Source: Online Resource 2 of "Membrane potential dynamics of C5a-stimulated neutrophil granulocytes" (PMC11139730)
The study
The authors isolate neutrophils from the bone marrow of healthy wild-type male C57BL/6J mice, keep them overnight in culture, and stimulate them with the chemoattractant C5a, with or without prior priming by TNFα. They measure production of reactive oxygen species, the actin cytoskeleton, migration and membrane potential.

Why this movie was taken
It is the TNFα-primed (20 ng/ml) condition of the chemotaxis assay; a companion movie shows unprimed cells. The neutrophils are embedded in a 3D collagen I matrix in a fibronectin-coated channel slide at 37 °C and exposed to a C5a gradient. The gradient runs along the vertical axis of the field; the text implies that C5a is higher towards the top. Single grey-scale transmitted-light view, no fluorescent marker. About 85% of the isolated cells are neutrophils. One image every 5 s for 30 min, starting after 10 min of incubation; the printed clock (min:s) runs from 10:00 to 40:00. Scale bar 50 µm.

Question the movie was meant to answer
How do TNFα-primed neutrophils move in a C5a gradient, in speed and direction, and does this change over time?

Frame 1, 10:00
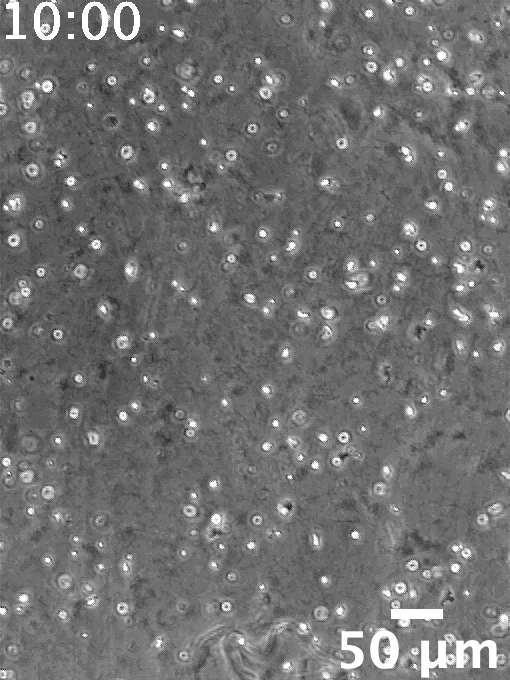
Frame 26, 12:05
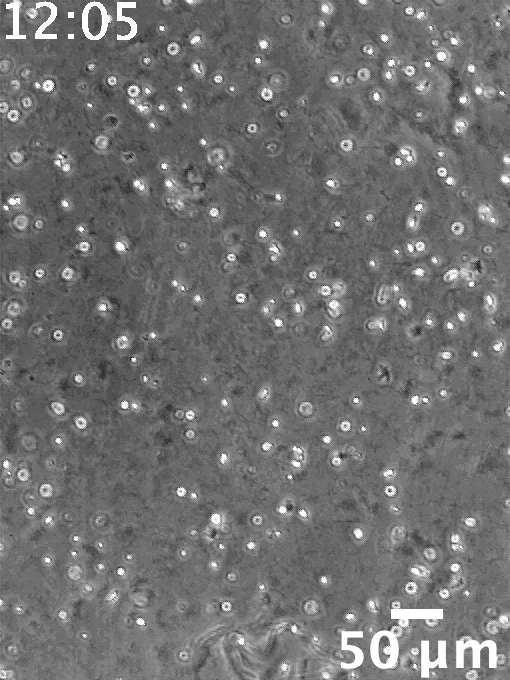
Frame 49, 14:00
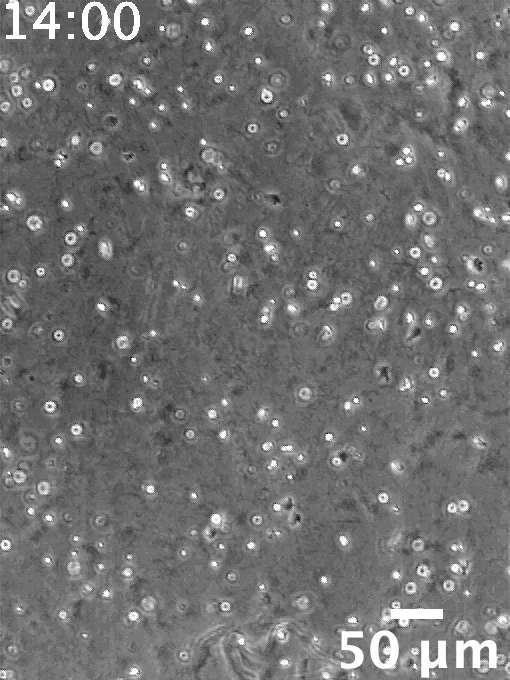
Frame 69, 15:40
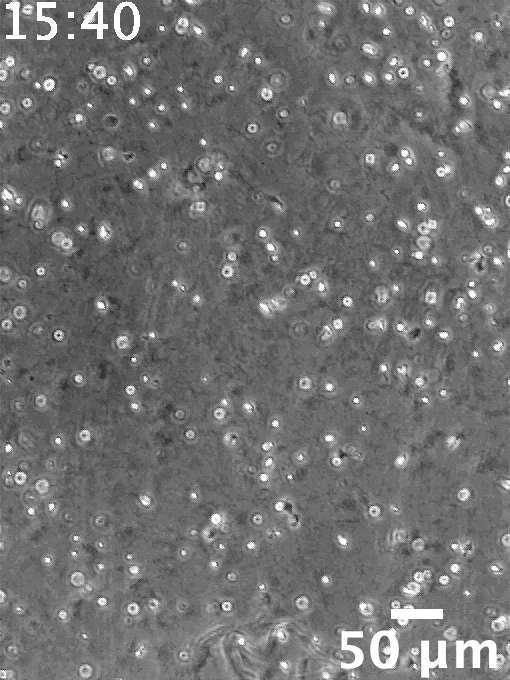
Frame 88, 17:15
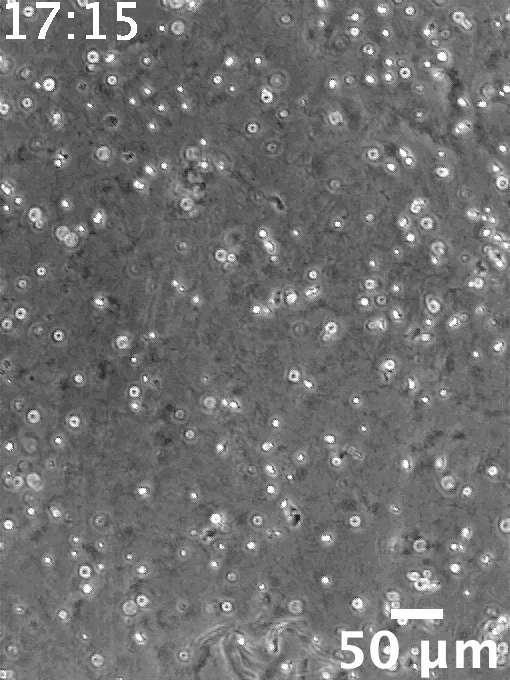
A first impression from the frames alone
Phase-dark bodies stay almost in place yet change shape for the whole recording. The upper-centre body is a dark horizontal streak at 10:00, compact near 14:00, crescent-shaped near 17:00, and a thin vertical form at 22:50 and again near 31:50, while it shifts only about a body length or two. The one below mid-field also changes outline repeatedly, and one at the right edge becomes elongated near 20:15. My notes split the cells into movers and static compact cells, and these fit neither class: active shape change with almost no travel. They may be flattened monocytes or macrophages (about 15% of the preparation is not neutrophils), perhaps spread on the fibronectin-coated surface. They could instead be neutrophils trapped at another depth, because phase contrast can reverse through focus.

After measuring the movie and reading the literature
One anchored cell flips between dark and bright
One cell in this chemotaxis assay stayed almost in place for 21 minutes while repeatedly changing outline and switching between a dark and a bright look, probably by flattening and rounding; similar slow dark bodies occur without TNFα, but neither the cell type nor the cause was tested.

What cannot be decided comes first. The movie has one focal plane and no marker, so cell type, depth and adhesion are untested, and there is no C5a-free movie for comparison.

Most cells here are phase-bright. The first reader picked out dark bodies that change shape without travelling. This holds firmly for one of six dark sites, the upper-centre body. The field neither drifts nor loses focus. Over about 21 minutes the body moved a net 15 px (about 15 µm), while its image correlation fell to about 0.5 within a minute; two static bright cells kept 0.85. For 249 consecutive frames nothing bright entered the surrounding ring, and in that time it switched between dark and bright 14 times. Among 150 random patches the highest number was 4.

Several parts of the description need correction. The body is not always dark: a bright spot was present in 109 of 255 frames. It cannot be followed to the end, because bright cells crowd over it. The right-edge body did not elongate near 20:15; a second dark streak lay beside it and moved off. The lower site has several visitors. The five other sites had neighbours most of the time; four showed no switch in their clean frames and the fifth showed two beside a constantly bright cell. I therefore do not extend the claim to them.

The switch in contrast suggests an explanation. Spread neutrophil-like cells are dark and rounded ones bright in phase contrast. The dark area shrinks when the bright spot is present. The simplest reading is one live, anchored cell that spreads and rounds. The source paper reports that C5a makes neutrophils adhere to fibronectin with little translocation and that primed, stimulated cells flatten, but that was in 2D; Figure 4 plots only tracks, index and velocity for the gel. Against this reading, a dark strip often persists beside the bright spot, so two overlapping objects, or one cell moving through focus, are not excluded.

The unprimed companion has slow dark bodies too, with 1, 2, 4 and 0 switches in clean time. Since a random patch there reached 6, this only suggests that TNFα is unnecessary.

I favour a neutrophil, since a moving cell showed the same dark look, but about 15% of the preparation is Ly6G-negative and a macrophage could look alike. What remains new is small: repeated in-place switching of a single cell, with a largely ordinary explanation. A z-stack or contact imaging with Ly6G, F4/80 and a viability dye would decide.

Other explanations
Monocyte/macrophage contaminant (about 30%). For: about 85% Ly6G purity, overnight culture in WEHI-3B medium; ruffling in place fits (general knowledge). Against: a moving cell showed the same dark look, so the look does not need another lineage. No marker: not testable here.

Same cell moving through the focal plane, or tilting (about 10%). For: single plane, gel with depth. Against: dark phases have sharp irregular outlines and global focus is constant, which excludes stage defocus but not movement of the cell itself.

Two overlapping objects, one dark and one intermittently bright (about 5-8%). For: a dark strip often lies beside the bright spot. Against: the bright spot appears and vanishes with nothing crossing the ring, and dark area falls as it appears (r = -0.42), though partial covering would do the same. A cell arriving vertically is not excluded.

Passing cells (<3% for the upper body before frame 250). They DO account for the right-edge elongation and much of the lower site, and cannot be excluded for the other sites.

Dead cell or debris (about 3%). Against: repeated large changes while nearby static cells hold. No viability dye.

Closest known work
NEAREST, opened: PMC2892486 (passages): fMLP-treated HL-60 neutrophil-like cells on fibrinogen; rounded cells bright, spread cells dark and irregular in phase contrast. Same contrast rule. Differs: cell line, 2D, endpoint stills, no repeated switching.
PMC11139730 (source, opened): same cells and stimulus; flattened, strongly adherent neutrophils that barely translocate. Differs: fixed images and 2D tracks.
LEFT AS NEW: only the repeated switching in place, in one cell, during a gel chemotaxis assay.
PMC7911467 (passages): adherent neutrophils bright, transmigrated ones dark grey; similar optics, other geometry.
PMC3808352 (passages): filamin-A-null mouse neutrophils extend pseudopods but fail to retract the uropod; model for anchored active cells, no molecular evidence here.
PMC10245588 (passages): chemoattractant-driven spreading then swelling; population curve, no anchored cycling.
PMC8202084 (passages): ARPC1B deficiency, crawling and 3D migration defects; loosely related.
PMC4320071 (opened, keyword search gave no match). PMC9232129 and PMC5614560: abstracts only.

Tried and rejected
Absolute-darkness detector with linking: picked mostly static background texture (114 static tracks), gave no long tracks in the companion, so no counts or priming effect are claimed. Occupancy ranking found the sites, but many windows were halos of passing cells; the 6 and 4 sites are a visual selection. Rhythm: autocorrelation about 0.17, not claimed. A first null on four hand-picked empty patches failed: without the ring test, static texture and movers triggered the dark and bright criteria in it, so it was replaced by 150 random ring-tested patches per movie. That null weakened the companion repeats, which I had stated too firmly. The idea that the companion body at (17,552) leaves as an ordinary bright mover is rejected as proof: arrival from outside the image edge is not excluded. Measurements after about frame 250 dropped because of neighbours. Ten searches found no paper describing repeated in-place switching.

